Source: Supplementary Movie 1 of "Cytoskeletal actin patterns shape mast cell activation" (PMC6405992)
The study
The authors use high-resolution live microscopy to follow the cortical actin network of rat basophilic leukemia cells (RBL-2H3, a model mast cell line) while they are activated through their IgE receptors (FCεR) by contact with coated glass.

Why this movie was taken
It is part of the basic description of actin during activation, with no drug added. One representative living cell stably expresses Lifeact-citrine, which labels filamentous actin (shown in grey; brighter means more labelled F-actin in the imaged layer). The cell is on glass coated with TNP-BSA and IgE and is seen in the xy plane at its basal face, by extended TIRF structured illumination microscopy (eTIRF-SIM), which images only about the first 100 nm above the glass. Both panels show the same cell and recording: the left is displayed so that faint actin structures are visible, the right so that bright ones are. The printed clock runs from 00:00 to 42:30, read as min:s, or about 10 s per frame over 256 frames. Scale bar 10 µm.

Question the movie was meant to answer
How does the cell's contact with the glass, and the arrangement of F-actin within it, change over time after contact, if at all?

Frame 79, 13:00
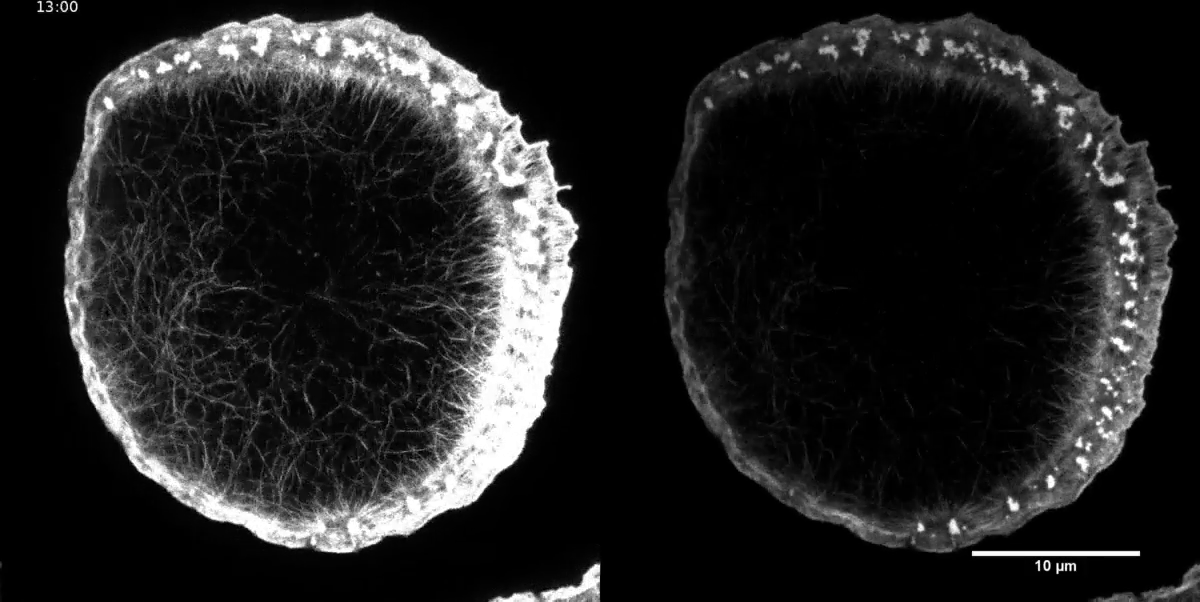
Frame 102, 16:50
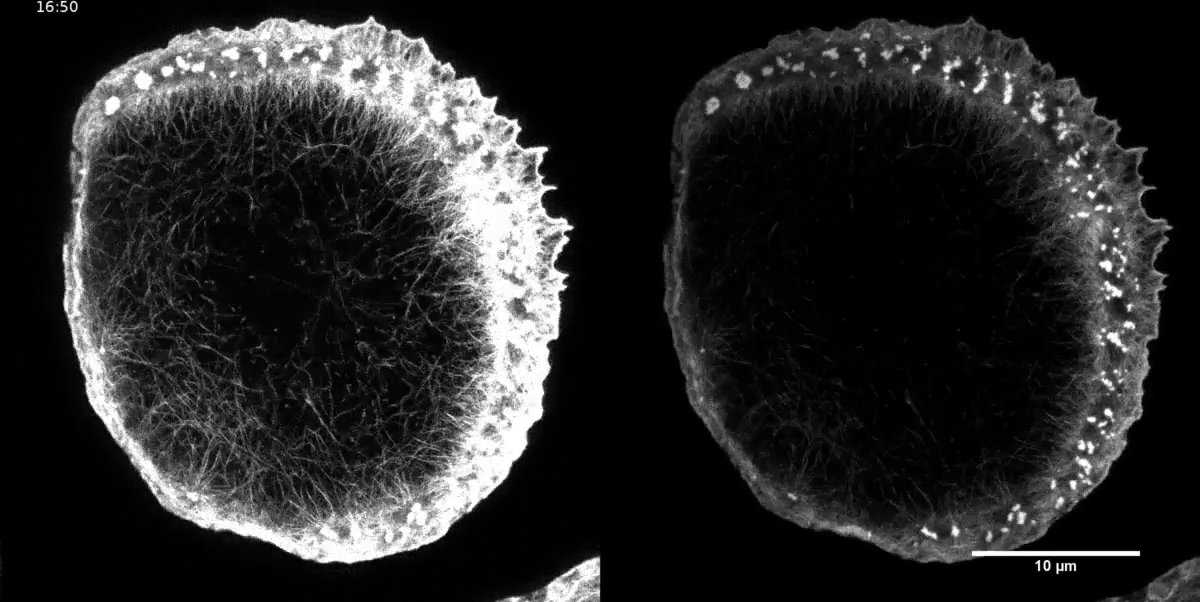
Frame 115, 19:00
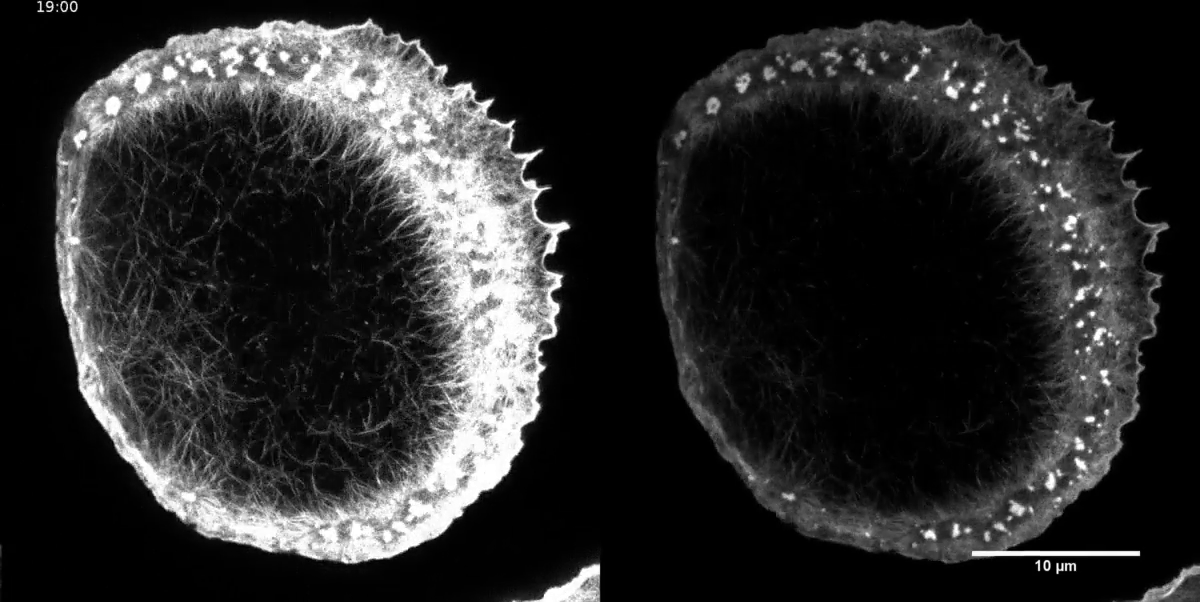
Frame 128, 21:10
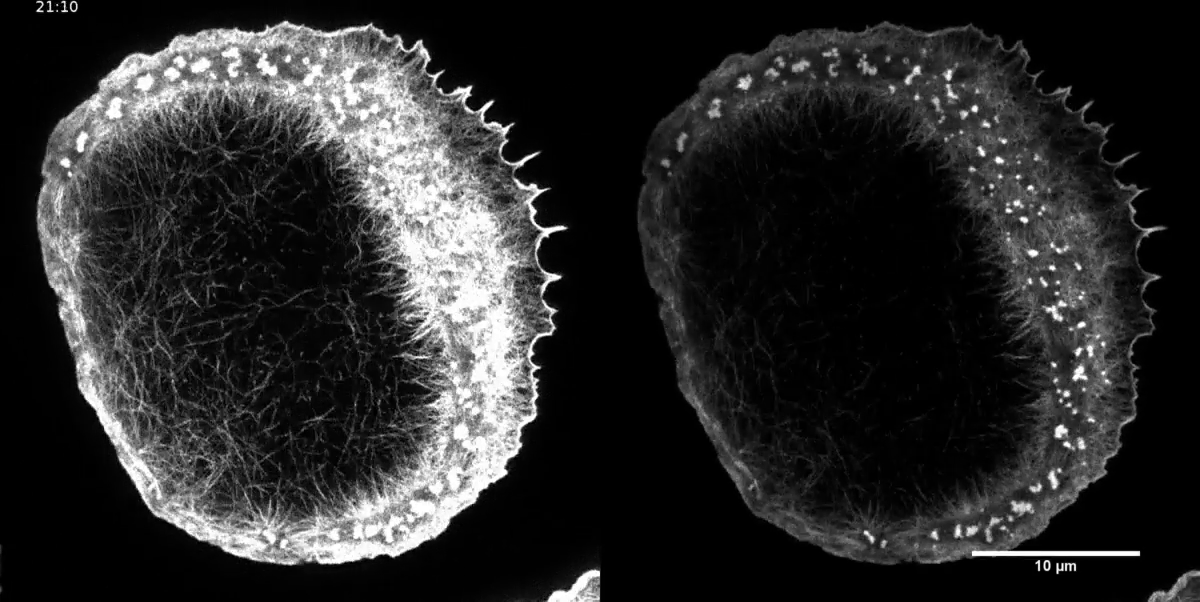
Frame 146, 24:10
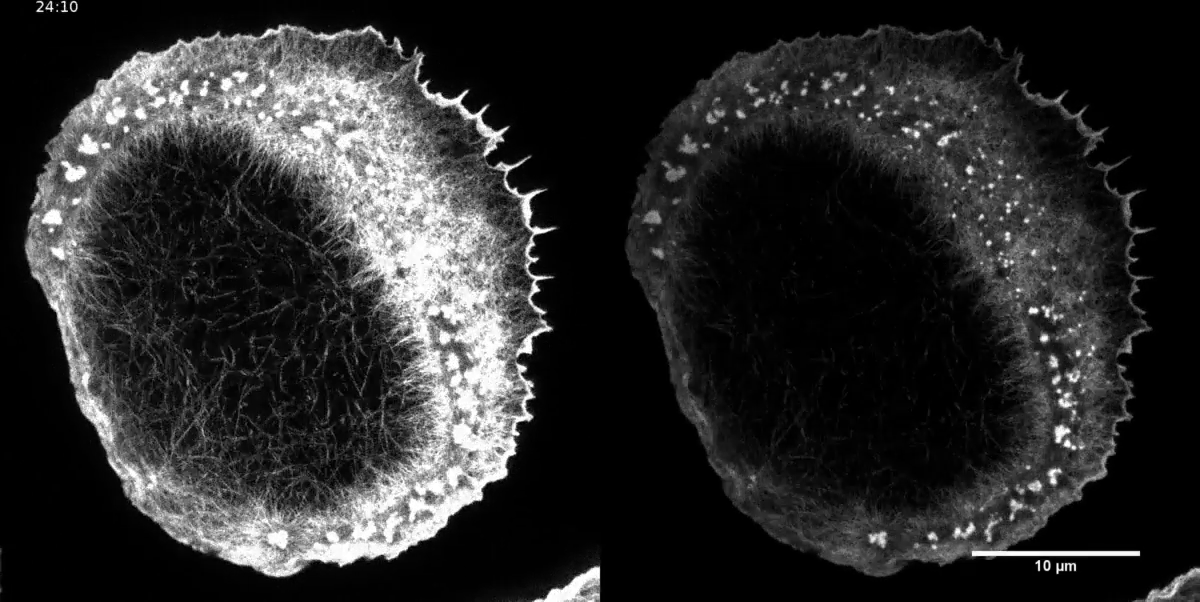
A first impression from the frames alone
The clearing closes at nearly constant area loss while rounding up, like curvature-driven shrinkage rather than a constant-speed wave. The notes call the return an assembly wave but never test how closure scales. Treating the noted diameters as ellipse axes gives an area of about 510 µm² at 13:00, 320 at 24:10, 225 at 29:10, 175 at 32:00, 120 at 36:00, 80 at 38:40 and 25 at 40:30. Loss is therefore about 14-19 µm²/min for some 25 min, rising to nearly 30 only at the end, while the aspect ratio falls from about 1.4 at 24:10 to about 1.1 at 36:00. A constant-speed front would lose area in proportion to perimeter, so its area loss should have fallen by about half. Constant area loss with rounding is what a boundary driven by effective line tension would give. A limited actin pool spreading inward is an alternative, since the band broadens and dims. The one-flank start from 14:00 needs an additional cue. These are rough estimates from rounded diameters.

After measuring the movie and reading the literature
Actin clearing closes by a one-sided front
In the one cell measured in full, the actin-free patch under an activated mast cell shrinks by a similar area per minute on average mainly because actin advances from one side, with little sign that the border pulls tight where it is most curved.

One cell could be followed through closure, and no experiment here perturbs tension or assembly during it, so the cause stays untested.

After the basal cortex clears, actin returns and closes the hole. The first reader, from rounded diameters, saw constant area loss with rounding and proposed line tension. Segmentation supports the broad numbers: about 480 µm² at 13:00 to 13 at 40:40, averaging 12-18 µm²/min, with no fall in step with perimeter. But loss is not steady. Three-minute bins run from 6 to 22 µm²/min, with a near-stop at 33-37 min, and over 14-38 min a single-speed front fits better at three of five thresholds. Nor does the hole simply round: aspect ratio rises from 1.13 to about 1.5 by 23-25 min, then falls to 1.1. Synthetic curvature flow only rounded.

Does more curved border move faster? The method gave a within-frame correlation of 0.94 on synthetic curvature flow and 0.04-0.08 on the movie; curvature explained 7-9% of speed variance, border direction 42%. The NE flank advances at 0.6-0.8 µm/min to about 33 min while W and SW stay put or move outward. E and NE average 10.6-10.7 nm/s at the preferred threshold, though the same fit fails at fix50 and speed varies, with a stop on NE. From 14 to 34 min 24-40 µm of border is advancing while perimeter falls. A front of similar width and speed sweeps a similar area per minute. The original inference assumed that a constant-speed front must move on all sides.

Against my reading: direction leaves over half the variance; the later rounding needs N and SE borders to join; and in frames 200-236 a curvature term adds 8-19% of variance, mostly between times rather than along the border. A tension contribution after 24 min is therefore possible. In the last four minutes the laws tie. Movie 6 lost area slightly more linearly than at single speed, but elongated; its video is stretched and its local speeds were not tested.

The source paper already reports the return: its legend has the wave turning by 180 degrees, and Fig. 1d gives 12 nm/s in this cell. It has no area or curvature analysis that I found; Supplementary Fig. 2 and Figs 2 and 4 were read as captions only. Near-linear closure with real curvature dependence is known in epithelial gaps, and closing polymerization fronts in dorsal ruffles. Line tension as main driver is not supported; what survives is ordinary, with an unexplained pause in one cell.

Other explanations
1. Curvature- or line-tension-driven border (the finding). For: near-linear mean loss; rounding from 25 to 36 min; needed coefficient 16/(2π) = 2.6 µm²/min is near pooled fits of 1.6-2.1 and within 1.7-3.6 in frames 200-236; Movie 6 also near-linear. Against: elongation for the first 10 min or so, when the curvature coefficient is negative (-0.3 to -0.9, frames 85-146); synthetic curvature flow only rounded (1.53 to 1.07); low within-frame r; near-stop at 33-37 min; Movie 6 elongated. As main driver about 8%; as an added term after 24 min about 35%, untested by perturbation.

2. One constant speed on all borders. For: fits 14-38 min better at fixed thresholds; in the last 4 min, when all sides move at 0.72-1.09 µm/min, it ties with linear area (RMSE 4.7 vs 5.0, 7.2 vs 7.2, 5.8 vs 5.5). Against, before 33 min: W/SW do not advance; the synthetic version elongates to 2.63 while the cell rounds. About 3% for the whole closure.

3. Limited actin pool. Rim falls from 157 to about 80 grey levels, interior about 21-30 (40 in the last frame measured). Bleaching and clipping (left panel up to 5% of pixels) could do the same. Cannot tell; not exclusive of the front.

4. Artefact. Five thresholds agree on the trend. A sharpness dip at 34:50-36:40 overlaps the pause, but area is flat from 34:00 to 37:00, longer than the dip; focus is not fully excluded. The cell's W edge leaves the frame late and drift was not registered, so stillness of the W border is relative to the image.

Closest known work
Nearest, opened: PMC6405992 (source). Same cell, same one-sided return, 12 nm/s. Left as new: only the area, shape and curvature measurements and the pause, in one cell.

PMC4510701 (epithelial gap geometry; passages opened): gap area falls near-linearly whatever the shape and edge velocity depends on local curvature. Same: near-linear loss. Differs: tissue; here curvature dependence is weak.

PMC5481797 (circular dorsal ruffles; passages opened): an actin ring expands, usually reverses near nucleus or cell edge, and closes as a polymerization front without contractility in the model. Same: reversal and closure. Differs: dorsal membrane, other cells.

Search results only, not opened: PMC2851664, PMC11378572, PMC4448150, PMC6608937, PMC5316839.

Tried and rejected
First curvature regression (1.5 µm smoothing) failed its positive control (r 0.05 on synthetic curvature flow); its curvature numbers are discarded, its direction speeds kept because the directional control passed (R² 0.96). Replaced by low Fourier modes and a longer window. Otsu dropped after frame 217. First segmentation script returned nothing. fix40/fix50 cut into faint filaments at lower left; fix50 line fits poor.

Movie 6: area 254 to 49 µm² from frame 1 to 34; slopes -37 to -41 µm²/min; line RMSE 6.6, 7.4, 10.2 against 6.9, 8.4, 12.9 for single speed, which leans against a single-speed front there; apparent aspect ratio 1.14 to 2.15. Video looks stretched and was not corrected, and separate dark holes join the border. Direction test not run on it.

Not run: stage registration, error bars from other cells, any closure-stage perturbation (none exists in the files).

